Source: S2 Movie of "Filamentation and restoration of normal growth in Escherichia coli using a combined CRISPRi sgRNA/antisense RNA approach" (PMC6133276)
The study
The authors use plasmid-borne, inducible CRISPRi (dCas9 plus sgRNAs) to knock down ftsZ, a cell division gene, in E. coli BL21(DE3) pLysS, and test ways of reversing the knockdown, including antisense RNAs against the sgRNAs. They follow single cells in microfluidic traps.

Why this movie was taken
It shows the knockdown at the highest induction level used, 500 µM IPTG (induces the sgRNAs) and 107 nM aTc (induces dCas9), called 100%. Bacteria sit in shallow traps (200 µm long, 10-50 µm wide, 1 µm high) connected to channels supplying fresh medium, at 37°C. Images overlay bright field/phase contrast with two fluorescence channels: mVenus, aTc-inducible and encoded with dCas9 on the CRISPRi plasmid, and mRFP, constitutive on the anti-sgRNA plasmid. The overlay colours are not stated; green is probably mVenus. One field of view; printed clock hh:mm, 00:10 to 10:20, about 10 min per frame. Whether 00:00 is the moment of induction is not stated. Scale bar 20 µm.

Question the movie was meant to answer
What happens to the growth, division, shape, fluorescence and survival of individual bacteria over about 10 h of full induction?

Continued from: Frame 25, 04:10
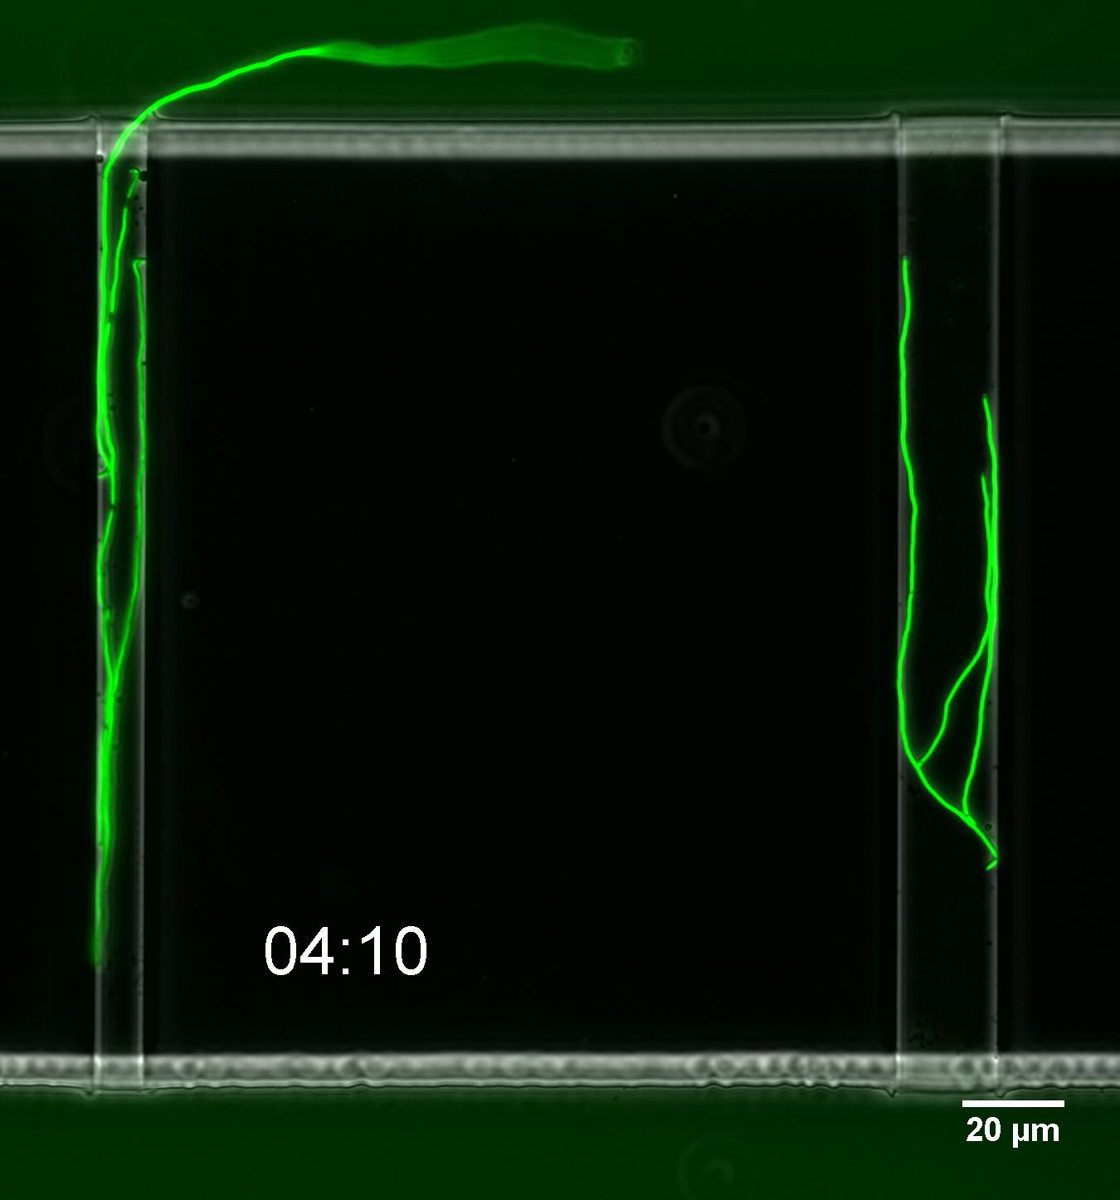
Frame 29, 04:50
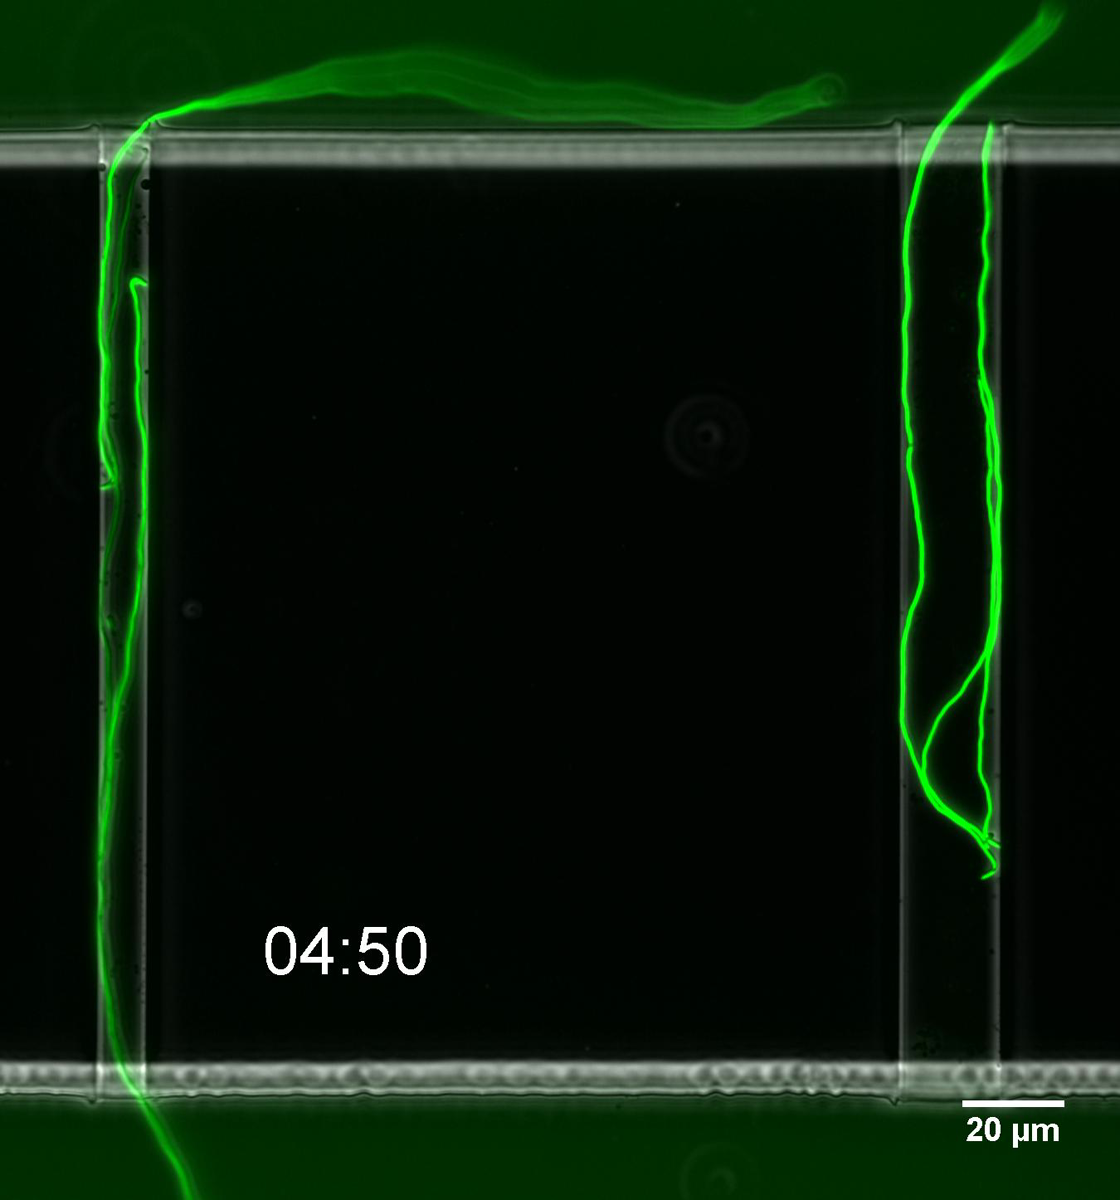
One filament has probably died while its neighbours keep growing without releasing daughters. The narrow-trap cell with gaps at 04:10 still has them at 04:20, but its probable mVenus is continuous again at 04:30, so those gaps were reversible and cannot have been completed septa. Its signal then falls to roughly a third to two-fifths by 04:50 while the filament beside it stays bright, leaving a dim cell-shaped outline. Transient loss of turgor followed by leakage points to a failing envelope. In other FtsZ-depleted E. coli, propidium iodide enters more cells, showing compromised membranes (PMC5061873), but here strain or dCas9 burden could also be responsible.

The other cells keep adding wall. The best-resolved filament grows from 126 to at least 186 µm, now entering the channel, and the presumed sisters together from about 143 to 240 µm, a doubling time near 55 minutes. The longest cell reaches about 220 µm but adds only about 1 µm/min, down from about 1.5 µm/min before 04:10, so it seems to slow first. A lower narrow-trap filament also emerges and runs out of view.

The notch near the best-resolved filament's middle deepens and hinges while both halves lengthen similarly, so it may be a stalled or completed septum; the halves have not separated. The longest cell's broad outer part narrows and widens again, supporting flapping in the flow rather than swelling. The stalled small cell still glows, with no growth.

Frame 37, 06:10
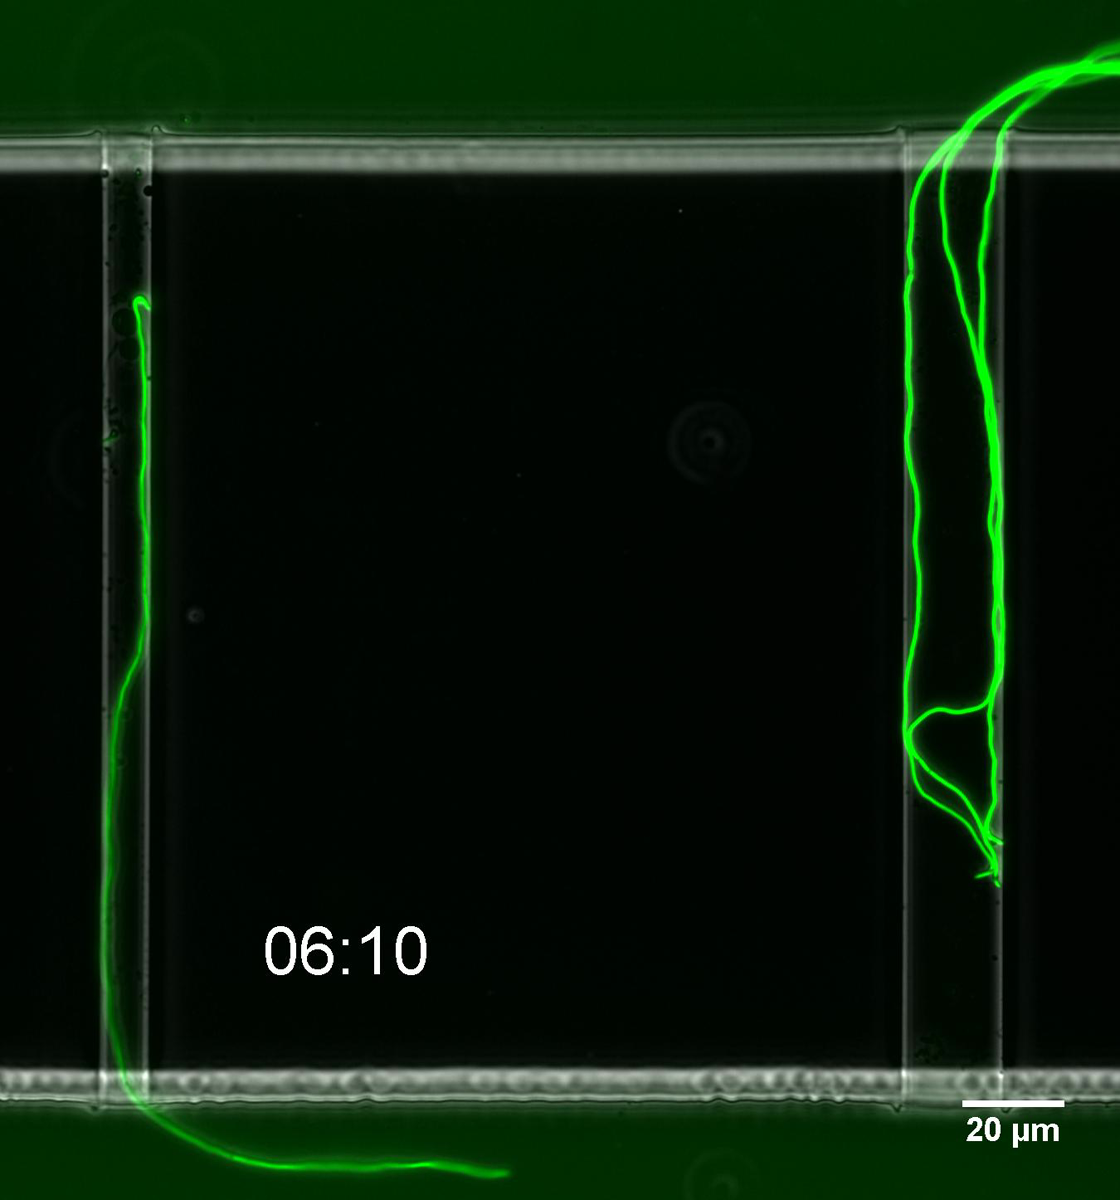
The filaments still release no daughters, but their elongation now slows, and a second narrow-trap cell is lost. The notch in the best-resolved filament moves outward as its inner part gains about 33 µm, averaging about 0.6 µm/min from 05:00 to 05:40 but nearer 0.2–0.3 afterwards. The halves stay joined despite flow on the outer end, so their wall is probably still connected, like a stalled septum.

The remaining narrow-trap filament, over 200 µm long, advances only about 10 µm after 05:20, so wall synthesis there is nearly stalled. One presumed sister instead extends steadily by about 12 µm per 10 minutes until it leaves the trap, while its inner loop bends more sharply. Slowing thus differs between cells despite shared medium, favouring cell-specific damage or burden over starvation. In other FtsZ-depleted E. coli, growth was largely unaffected for at least six mass doublings (PMC5061873); the best-resolved filament here slows at about that point.

The longest filament is whole at 05:10, about 235 µm long, and gone by 05:20. A faint streak ending in a bright spot where its outer end lay suggests lysis with loss of probable mVenus, though washout of the rest remains possible. The stalled small cell dims and loses its signal between 05:40 and 05:50. It never filamented, so length alone cannot explain its loss.

At the inner end of one presumed sister, a tip about 2 µm long is set off by a dark gap from about 05:40, and the tip moves with the filament, as if a septum near the pole had closed without separation.

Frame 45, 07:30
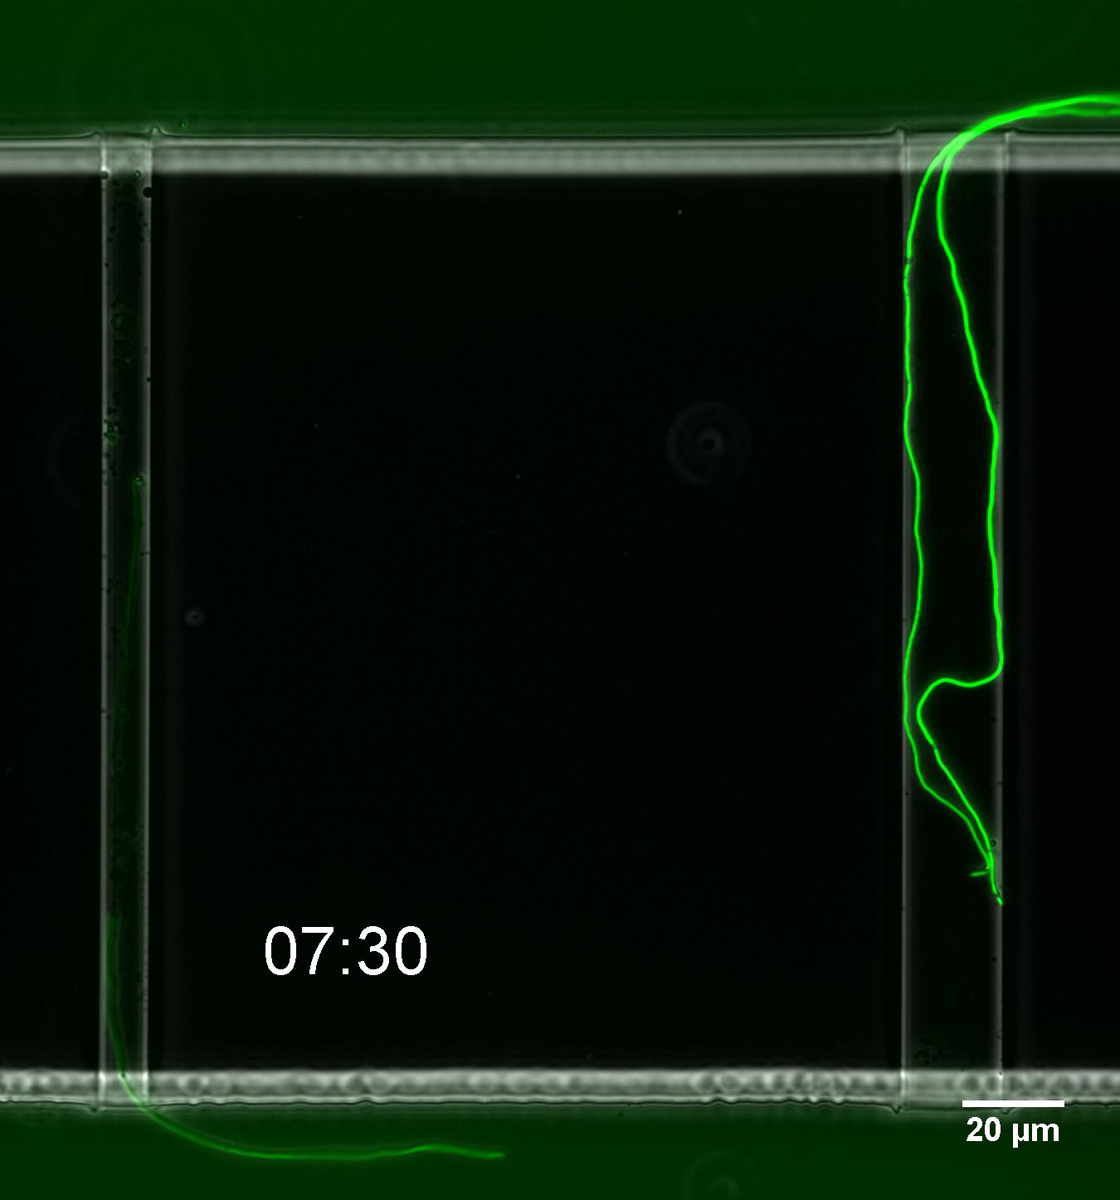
The survivors have almost stopped elongating, and two more filaments are lost, so prolonged filamentation now appears to be giving way to death. The narrow-trap filament advances only about 5 µm before stalling and dims gradually. Between 07:20 and 07:30 it loses most of its probable mVenus, leaving a faint, cell-shaped ghost. Both visible ends also pull back, which fits envelope failure and lost turgor, though part of the inner end may simply have become invisible. The gradual dimming suggests slow leakage or failing synthesis before rupture.

In the wide trap, the straighter filament along the wall shared with the looped one fades by 07:20 and is gone at 07:30. Fading first favours lysis followed by washout, but no ghost remains to prove it.

The two remaining filaments stay bright and release no daughters, and their bends hardly move. In the best-resolved one the old notch stops moving by about 06:40, and from 07:00 the signal is brighter outside it than inside. That step suggests that the notch now limits mixing, as a closed septum would. The looped one develops a narrow gap in its inner arm, faint from 06:20 and persistent from 06:50, while its 2 µm tip stays attached beyond its own dark gap. Unlike the gaps that opened and closed in the narrow-trap cell, these persist, which favours stalled septa, though early damage remains possible.

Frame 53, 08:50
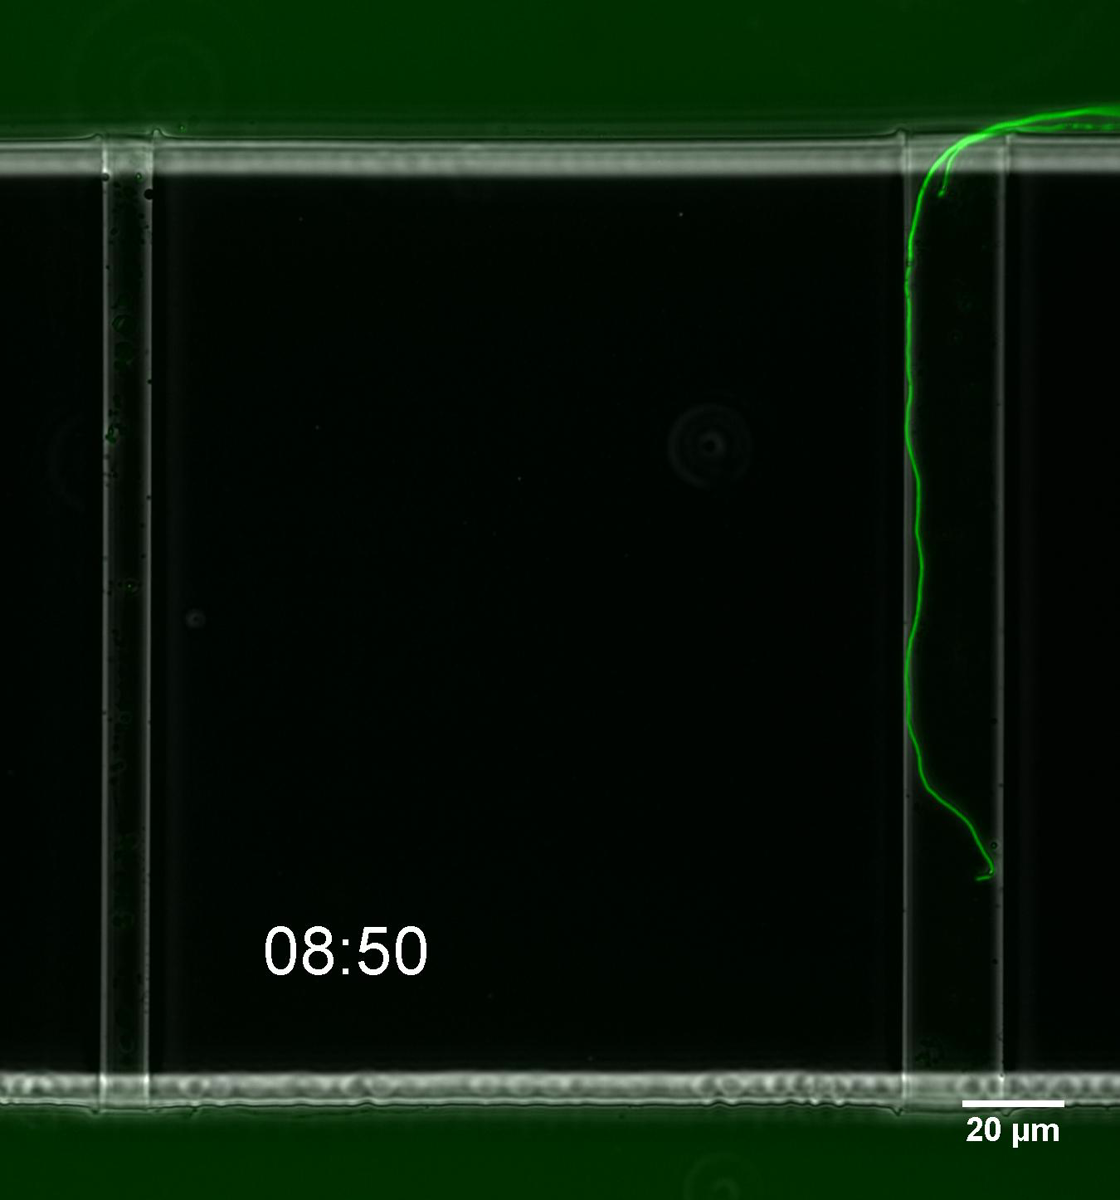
The population falls to one well-preserved filament, and that survivor has stopped growing too, so the cost of sustained division block now looks close to universal here. The looped cell is intact and bright at 07:50, but by 08:00 its loop is gone, leaving a dimmer stub near the trap mouth. The stub retreats about 20 µm by 08:10, then stays put, while the signal along the channel wall just downstream, probably its continuation, is broken into beads. The abrupt loss and dimming favour rupture or breakage, with flow pulling on the remnant, though the whole cell sliding outward is possible. The stub ends about 90 µm outward of the dark gap seen earlier, so nothing shows that the cell broke there.

The narrow-trap ghost loses its inner part by 07:40, and its faint outer thread disappears by 08:10, supporting envelope failure at 07:30.

The last filament keeps its bends, its notch and its inner end in place, so wall insertion is negligible. It dims along its length, most at the inner end, without the growth needed for dilution; failing mVenus synthesis with leakage or bleaching is likelier. It stays roughly 40% brighter just outside the notch than inside at 08:50, so the two sides probably no longer mix freely.

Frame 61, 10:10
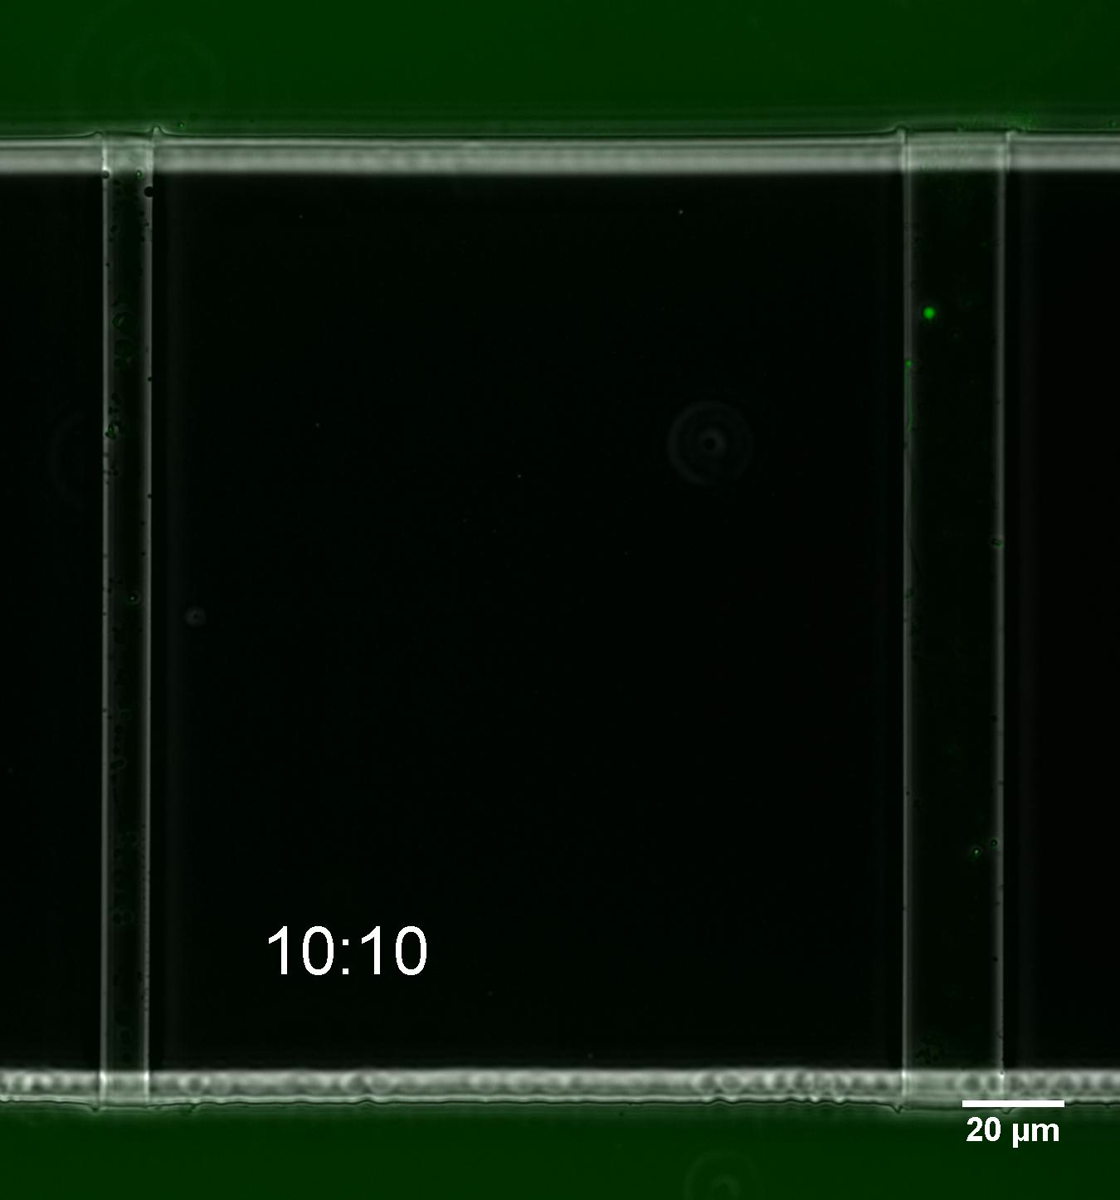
The last intact filament dies in stages, leaving no recognisable filament in view. The looped cell's stub goes first, between 09:00 and 09:10, probably pulled off by flow. At 09:20 the survivor shows a new dark gap about 3 µm wide, absent at 09:10, but its probable mVenus is continuous there again at 09:30. Like the gaps in the narrow-trap cell before it died, this is probably cytoplasm briefly drawing back as turgor fails, not a septum.

At 09:30 the part outside the long-lived notch is lost, leaving a faint thread, while the dimmed inner part keeps its shape right up to that notch. If one open cytoplasm had run through it, a rupture should have drained both sides. Together with the brightness step across it, this is good evidence that the notch had become a closed barrier, probably a septum whose daughters never separated. By 09:40 most of the inner part is gone too, and only about 25 µm next to the notch still glows, ending near a fainter dip in the earlier signal that may mark a second barrier.

That piece persists at 09:50; at 10:00 a bright round body about 2 µm wide sits on a thin thread instead, and by 10:10 the thread has come free of it, with a small bead at its own end. The body is probably resealed membrane or a spheroplast-like remnant holding mVenus, not evidence of recovery.

No filament visibly produced separated daughters. Growth long outlasted division, then stalled before these losses, though the fate of washed-out cells is unknown and filamentation cannot be separated from dCas9 burden here.

